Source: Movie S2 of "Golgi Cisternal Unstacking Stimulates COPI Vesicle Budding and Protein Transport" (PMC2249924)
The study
The authors use the Golgi stacking protein GRASP65 as a tool to alter how Golgi cisternae are stacked in normal rat kidney (NRK) cells, and test whether stacking affects protein transport to the cell surface.

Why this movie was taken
NRK cells in metaphase were microinjected with non-myristoylated GRASP65 protein (G2A mutant, used to block Golgi stack formation after division), a plasmid encoding the plasma membrane protein CD8, and Texas-Red dextran. The first frame shows the dextran (red), which marks injected cells. The later channel (green) is an Alexa 488-labelled antibody against the luminal domain of CD8, added to the medium at the end of mitosis; it reports CD8 exposed on the cell surface. The Golgi itself is not labelled. Single panel, widefield fluorescence, live at 37°C. The paper gives 2 min intervals over 70 min, but the file has 29 frames and no printed clock, so exact frame times are unsure. No scale bar is visible in the frames shown.

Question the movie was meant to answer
Does CD8 antibody signal on the injected cells change over time, and if so where and how fast?

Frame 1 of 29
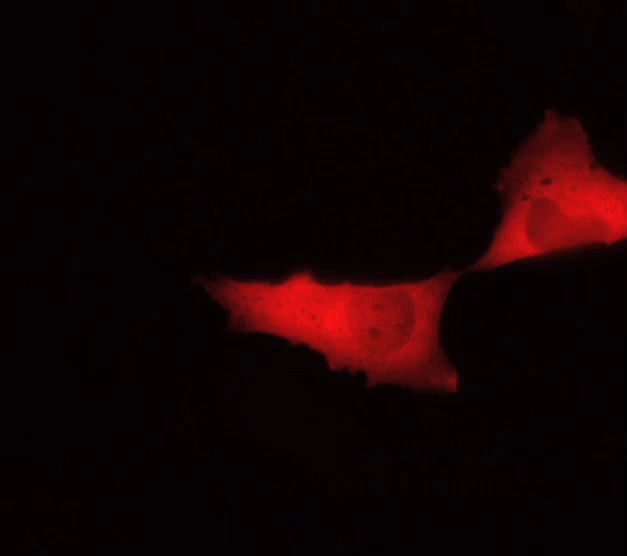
These NRK cells are set up to reveal how cargo reaches the cell surface when the Golgi is rebuilt after division. Normally, mitotic kinases phosphorylate GRASP65, its oligomers come apart and the Golgi stacks unstack and vesiculate. At mitotic exit GRASP65 is dephosphorylated, and oligomers on facing cisternae link them again. The injected G2A protein lacks the myristoyl group that helps anchor GRASP65 to membranes, so it probably occupies endogenous GRASP65 without bridging cisternae. CD8 is the cargo: its plasmid must be transcribed, and the protein made at the ER and carried through the Golgi. The antibody in the medium can bind only once CD8's luminal domain is exposed outside.

Both dextran-filled cells have left mitosis: they are flat and spread, with ragged edges, and each has a discrete nucleus dimmer than its cytoplasm, as expected if re-formed envelopes limit dextran entry. Darker spots in one nucleus are probably nucleoli, a sign that the nucleus is back in interphase organisation. A thin cytoplasmic process runs between the cells, so they are probably daughters of one injected metaphase cell, though adhesion between neighbours could look similar. This frame shows only dextran, so it says nothing yet about surface CD8 or Golgi stacking.

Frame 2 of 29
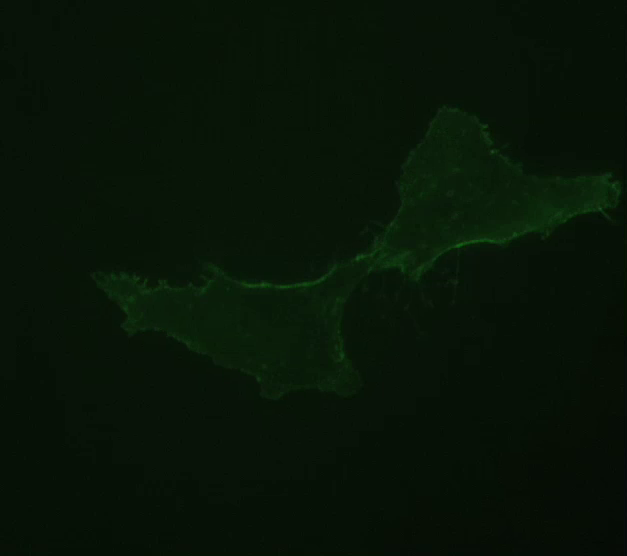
Both daughters already carry some CD8 on their surface, so the secretory pathway has been moving cargo from ER through Golgi to plasma membrane, even with the G2A protein present. The switch from dextran to antibody is a channel change, so this is the baseline, not a sudden arrival of CD8. The antibody faintly covers both cell bodies and outlines their edges, fine protrusions and the process joining them, with no dark nucleus and no bright juxtanuclear patch. That fits antibody bound outside, unable to reach CD8 still inside the Golgi.

The brightest lines follow the smooth concave edges, probably because steep or folded membrane there is seen edge-on, so they need not mark preferred delivery sites. Small spots over the upper cell could be membrane folds or antibody already endocytosed. Thin threads beyond its lower edge are probably filopodia or retraction fibres carrying CD8. The delivery rate, and any effect of G2A on it, cannot be judged from one time point.

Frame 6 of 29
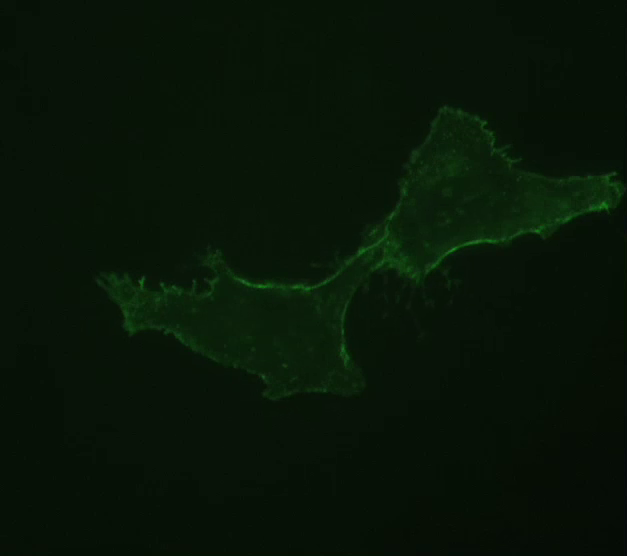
Both daughters are displaying more antibody-labelled CD8, and the rise is gradual over the four steps (about 8 min if the 2 min interval holds). The antibody signal strengthens along the concave edges, the joining process and the finger-like protrusions of both cells, so the gain is shared rather than confined to one site. The cargo is probably still arriving by fusion of post-Golgi carriers, but antibody slowly saturating CD8 already outside would give the same early rise. The flat cell bodies brighten less than the edges, where folded membrane stacks more CD8 into the light path; sharper focus may add to this.

The edges are also active: the left cell's protrusions lengthen and branch, probably through actin assembly, while the thread below its sister disappears. A few small spots become clearer over the left cell, possibly early endocytosis of antibody-bound CD8, though surface clusters would look the same.

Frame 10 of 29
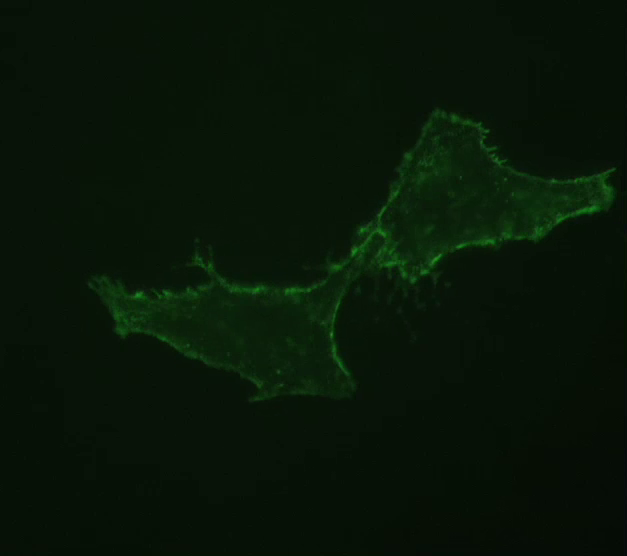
Both daughters keep gaining antibody-accessible CD8 without any visible pause or burst, about 20% more in total over these four steps, so ER-to-surface transport is probably still running with G2A present. The gain is clearest along the edges, in the fingers at the left cell's tip and in patches over its sister's upper body. Slow antibody binding to CD8 already outside remains possible. Some edge lines also thicken and become patchy, perhaps from ruffling or a small focus change, so edge brightness alone does not measure delivery. Small spots have meanwhile become about twice as common over both bodies as when the antibody was first seen. Some are probably endosomes carrying antibody-bound CD8, though surface clusters would look the same.

The labelled membrane now helps to define the cell contact: the left cell's process ends as a blunt, outlined tip against its sister. The earlier "joining process" is therefore more likely one cell's protrusion at a contact than an open cytoplasmic bridge.

Meanwhile, the left cell fills the notch between its upper fingers, probably by actin-driven lamella growth, and its rounded lower lobe narrows to a corner, suggesting local retraction.

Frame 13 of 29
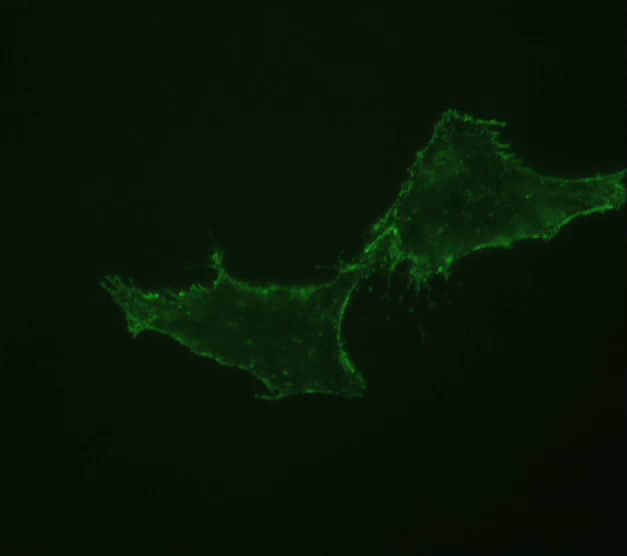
Both daughters continue to gain antibody-labelled CD8, by about 8% over these three steps, which is slower than before but not a stop. Delivery from the Golgi is probably still adding cargo, although late antibody binding could contribute and one condition cannot show whether G2A changes the rate. Discrete spots over both cell bodies become crisper in the last two frames, without a clear rise in number, and slightly sharper focus may explain part of this. Some are probably endosomes, since a bivalent antibody can crosslink CD8 and promote uptake, as antibody crosslinking does for acetylcholine receptors (PMC3934987). If so, the antibody stays bound inside and the total signal counts internalised as well as surface CD8.

The upper daughter pulls in part of its lower margin beside the contact: a concave arch opens first, then threads and beads become clearer between the cell and the substrate. This favours retraction fibres, CD8-bearing membrane left at adhesions. Its upper corner meanwhile pushes out a straight spike, probably on bundled actin. The left cell's forked protrusion collapses to a single knobbed stalk, and its tip at the contact sharpens. The shared sideways shift of both cells is probably field drift, not migration.

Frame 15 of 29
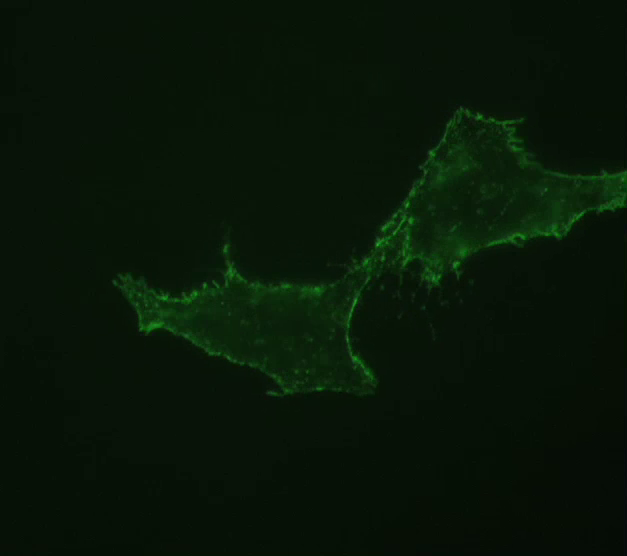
The daughters still slowly add antibody-bound CD8, about 5% in two steps, while the membrane carrying it keeps being remodelled. The gain continues at the gentler pace of the previous interval, so delivery, or late antibody binding, still outruns any loss of label. The spots over both bodies persist, and in the upper daughter a few now line up as short streaks. These are probably tubular or moving endosomes, though surface folds could look the same.

On the upper daughter's lower margin the membrane curls into a small loop that lasts over two frames, probably a ruffle and possibly the start of a macropinocytic cup. Its upper corner spreads a clearer comb of fingers, while the left cell's knobbed stalk becomes longer and thinner. The threads and beads below the contact stay put relative to both cells as everything shifts together. Since such remnants are probably fixed to the substrate, this supports field drift over migration.

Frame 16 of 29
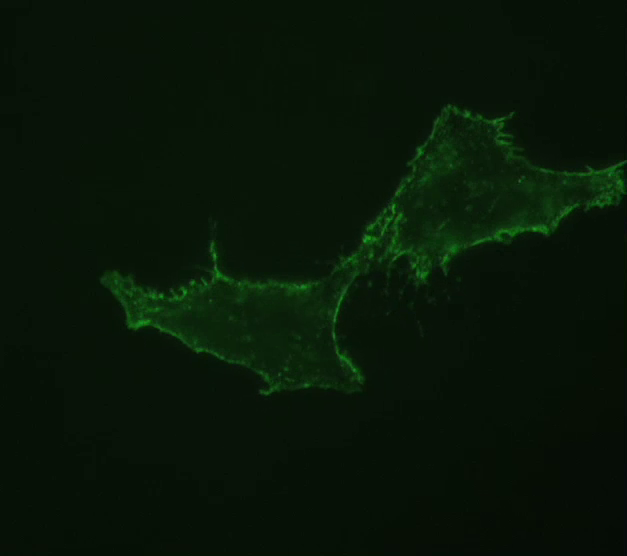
Both daughters gain only about 2% more antibody-bound CD8 in this step, a change in keeping with the slow rise so far and too small to show a change in delivery. Within the upper daughter, the short streaks stay almost fixed relative to the cell over this step. That weakens my earlier suggestion of moving endosomes and favours surface folds or other stationary structures. One bright spot, by contrast, shifts toward the middle of the same cell beyond the shared drift. It is probably a moving endosome, though one spot fading as another appears would look the same.

Remodelling continues at the edges. Near the contact, the upper daughter's lower margin is outlined as a clearer concave arch between anchored points, and a round knob beside it becomes a pointed tether, consistent with membrane under tension between adhesions. The marginal loop now persists into a third frame, so a stable fold looks likelier than a closing macropinocytic cup. The left cell's lower corner spike shortens, probably by local retraction.

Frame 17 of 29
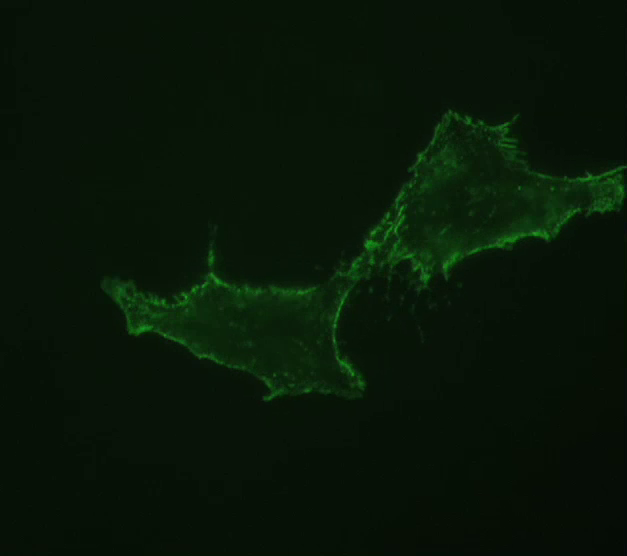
The two daughters gain about 5% more antibody-bound CD8 in this step, continuing the slow rise with no sign of a burst or a loss. Delivery probably still adds cargo, though late antibody binding would look similar.

The upper daughter mainly reorganises its margin. The loop on its lower edge loses its open centre and becomes a thicker band with a small bump, so the fold has probably collapsed against the edge. No ring-shaped vesicle appears just inside, which gives no support for macropinocytosis. At its upper corner the fingers become straighter and more parallel, with faint membrane between their bases, as expected of actin-bundled filopodia or of retraction fibres under tension. The streaks beside the contact also sharpen into longer, aligned lines, probably membrane folded along that tensed edge, though focus could contribute.

The bright spot I suspected of moving now stays put relative to the cell. Endosomes often pause, so this does not rule one out, but its identity remains uncertain.

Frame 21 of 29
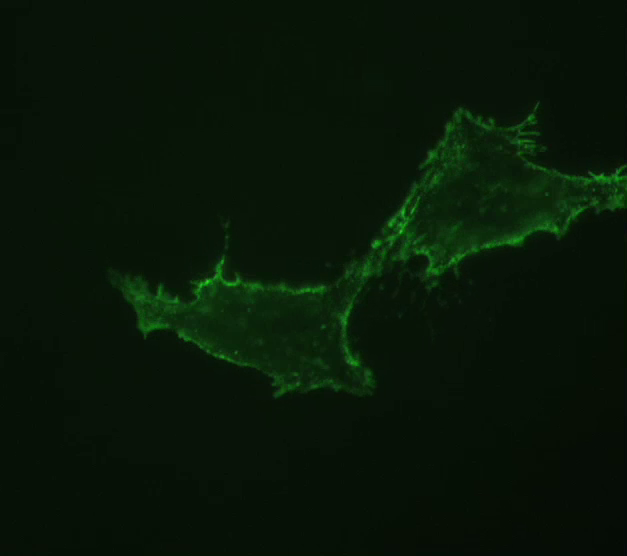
Both daughters go on gaining antibody-labelled CD8, about 10% over these four steps, while they remodel the membrane that carries it. Flat bodies brighten as well as edges, so folding at the margins cannot account for all of it and continued delivery is the simpler reading. It still cannot reveal whether G2A alters the transport rate. In each cell a dim oval near the nucleus now stands out against brighter surroundings. Antibody-bound CD8 collecting inside the cytoplasm, which the nucleus excludes, would produce this, although haze from the bright margins could contribute.

Beside the contact, the upper daughter tightens its lower margin: two prongs draw in toward one corner, and the shallow arch becomes a rounded bay. Actomyosin contraction between remaining adhesions would explain this. The thread left outside fades, perhaps through detachment, bleaching or a focus change. At the same cell's upper corner the leading finger's tip advances beyond the shared drift, which favours growing filopodia, while the margin behind the comb draws back a little.

The left cell raises a ragged shoulder at its stalk's base, first on one side, then with a spike on the other. Its lower corners turn into ruffled fringes, while its far tip thins into wisps, so protrusion and retraction proceed in different parts of the same cell.

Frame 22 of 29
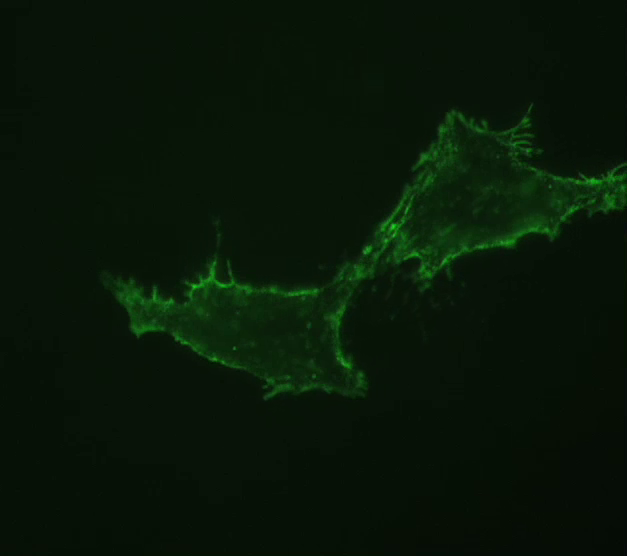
The left daughter is extending the spike on the contact-facing side of its stalk, and in a single step it goes from a short knob to a long, straight process. Polymerisation of a parallel actin bundle probably pushes it out as a filopodium. CD8 antibody outlines it at once, most simply because labelled membrane already on the surface flows onto it, so no targeted secretion is needed. The older stalk beside it thins and dims toward its tip, while its base stays anchored.

Beside the contact, the upper daughter's rounded bay becomes smaller and shallower, so its margin is probably relaxing or refilling locally rather than continuing to tighten.

One spot in the left cell moves inward from the lower margin, beyond the shared drift. It is a better endosome candidate than the earlier one, although one spot replacing another remains possible. The antibody-bound CD8 total rises by about 3%, in line with the slow gain and without a new delivery wave.

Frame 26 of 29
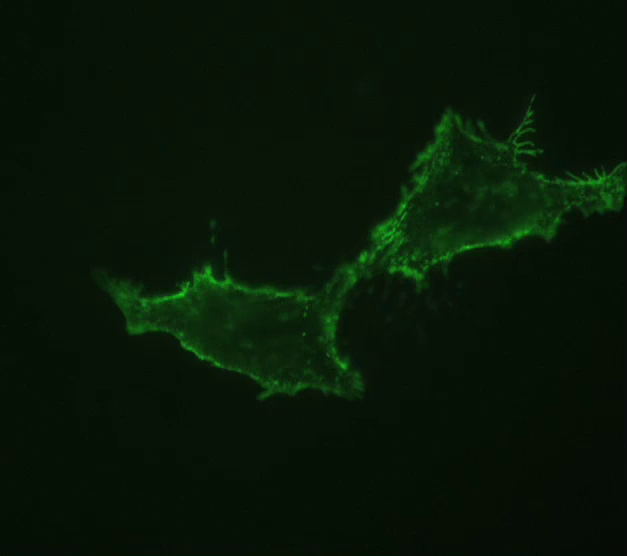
The left daughter is abandoning its old stalk. Its middle fades first and then only separate beads remain, while its base shrinks into a ragged shoulder. The outer bead keeps its place apart from the shared drift, so it is probably CD8-bearing membrane still stuck to the substrate after a thin tube pearled. The inner bead slips slightly toward the cell, so a thread too thin to see may still connect it. The neighbouring filopodium survives and its tip creeps outward, though it dims.

The upper daughter's bay shrinks over successive frames and is now filled, so its margin refills by local protrusion, continuing the relaxation seen earlier. At its upper corner the edge behind the fingers withdraws while the leading spike's tip advances beyond the drift, so growth and retraction both shape this comb.

Inside the left cell, the candidate endosome stays visible for most of the interval, then disappears, perhaps leaving focus. New spots form a line near the contact, possibly endosomes on a microtubule track, or a beaded surface fold. Total antibody-bound CD8 climbs by a further 7%; the last frame is, if anything, slightly less sharp, so focus does not explain the gain, and delivery is probably still running.

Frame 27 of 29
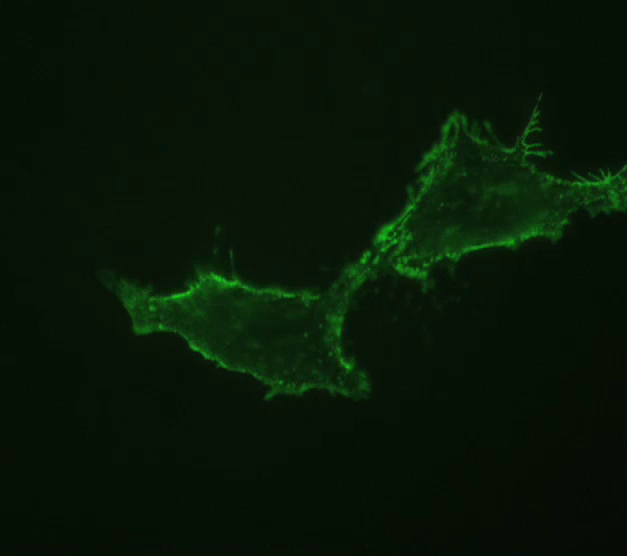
The daughters show no measurable gain in antibody-bound CD8 in this single step, which is too short to show whether the slow rise has ended, and they keep folding the membrane that carries it. In the upper daughter, the lower corner beside the contact changes from a clumped edge to a bright curled rim with a narrow dark slit behind it. A similar gap opens between two labelled lines at the cell's apex. Both are probably marginal ruffles or folds separating from the body, although slightly sharper focus could reveal gaps already there.

The left daughter smooths the ragged shoulder where its old stalk stood, as expected if the remaining base is being absorbed into the margin. Of the two beads left by the stalk, the inner one jumps toward the cell much further than the outer one. It is therefore probably still tied to the cell by a thin tube and being pulled in, rather than cut off and stuck. The neighbouring filopodium persists.

Near the contact, the left cell's line of spots gives way to scattered ones. That weakens the beaded-fold idea and fits dispersing endosomes better, but the individual spots cannot be matched across this step.

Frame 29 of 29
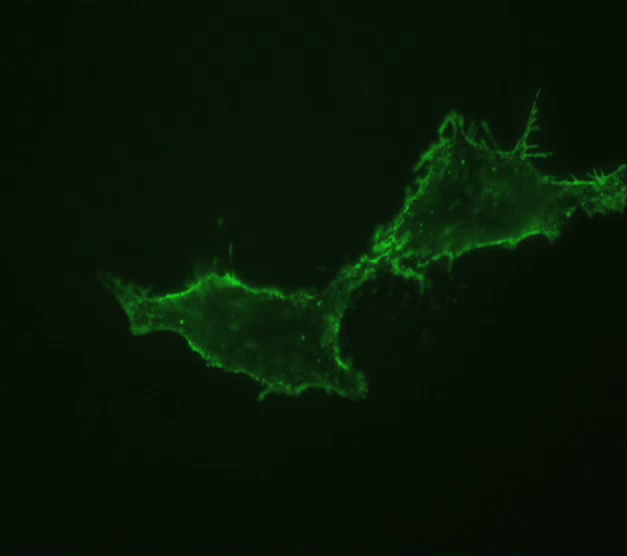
The daughters end the movie still slowly gaining antibody-labelled CD8, by about 3% in these two steps, and with roughly two and a half times the signal of the first antibody frame. The gain was fastest early and has slowed to less than half that pace without a clear plateau, so cargo evidently reaches the surface with G2A present. The rate cannot be attributed to unstacking, because approaching label saturation and uptake remain possible and there is neither a control cell nor a Golgi marker here.

Membrane folding continues. Near the contact, the upper daughter's long aligned folds first merge into a bright clump, then separate into short, crossing ridges, probably as tension along that edge relaxes. At its apex the slit widens into a lasting oval loop, favouring a real fold over sharper focus alone. The curled rim by its lower corner thins into a pointed prong.

The left cell draws the inner bead of its old stalk back to its margin while the outer bead stays outside, so this membrane is partly recovered. Its filopodium lengthens further. At the cell's narrow neck a bright spot appears and shifts toward the cell body against the shared drift. It is probably an endosome carrying antibody-bound CD8, although a moving surface cluster is possible.

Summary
CD8 made at the ER passes through the Golgi and reaches the plasma membrane, where antibody in the medium can bind its luminal domain. In NRK cells leaving mitosis, GRASP65 normally helps restack Golgi cisternae; the injected G2A protein is meant to block this, but the Golgi is not visible here. Frame 1 shows two dextran-filled, spread cells with interphase nuclei, probably daughters of one injected cell. Both already display faint surface CD8 in frame 2. The signal then rises at every step to frame 29 (roughly 54 min later at 2 min per frame; frame times are unsure), ending about 2.6 times as high. It climbs fastest up to about frame 10, then at about two thirds of that pace to frame 22 and less than half at the end. Delivery probably continues throughout, with slowing from label saturation, uptake or a falling supply. Meanwhile the cells keep reshaping their labelled membrane: protrusions grow and retract, margins fold, and spots appear over the bodies, some probably endosomes containing antibody-bound CD8.

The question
Yes for change and place, only partly for rate. Antibody-labelled CD8 increases on both injected cells to a similar degree, most strongly along the margins, at the contact and on protrusions. The flat bodies rise less, by about half to four fifths. The total is about 1.7 times the frame 2 value at frame 10, 2.0 at frame 16, 2.3 at frame 22 and 2.6 at frame 29, with an unchanged background and no clear plateau. CD8 therefore reaches the surface in G2A-injected cells. A true delivery rate cannot be read: signal was present at the start, antibody binding may lag, internalised antibody still counts, and the display may not be linear. With no matched control cell or Golgi marker, the movie cannot show whether unstacking speeds, slows or spares transport. In the study's other CD8 movie the signal starts closer to nothing and also keeps rising, but those are confluent cells with many dextran-filled nuclei, so the two rates are not comparable. Other work is divided: GRASP depletion has been reported to speed CD8 transport, yet GRASPs can also bind the tail of CD8, and that binding has been reported as required for its passage through the Golgi (PMC6660245). G2A might therefore act on CD8 other than through stacking.

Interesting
The left cell loses its old stalk while a neighbouring filopodium extends (frames 21–29), leaving two beads outside. The outer bead stays, but the inner one slides back to the margin between frames 24 and 29. This suggests a retracting tube that pearls while partly still connected, so some membrane is recovered and some may be left behind. Loss of the stalk and the bead's return are clear; the mechanism is a moderate-confidence guess. Imaging membrane dye, actin and paxillin together would test it.

Antibody-bound CD8 becomes more punctate between frames 2 and about 12, a few spots move inward (frames 15–16, 22 and 28–29), and a dim oval near each nucleus develops as the surrounding signal grows. Antibody crosslinking may drive endocytosis, so part of the later gain may lie inside the cells. Confidence is moderate, since haze from bright margins could also leave a dim centre. Acid-stripping surface antibody, comparing Fab fragments with whole antibody, and blocking dynamin would test it.

The upper cell's corner becomes a comb with a long spike (frames 13–29), while the edge behind it withdraws. The spike's tip moves outward relative to membrane remnants fixed on the substrate, so growth is real and retraction adds to it. Confidence is moderate to high. Live actin and fascin markers, plus formin or myosin II inhibition, would separate the two.

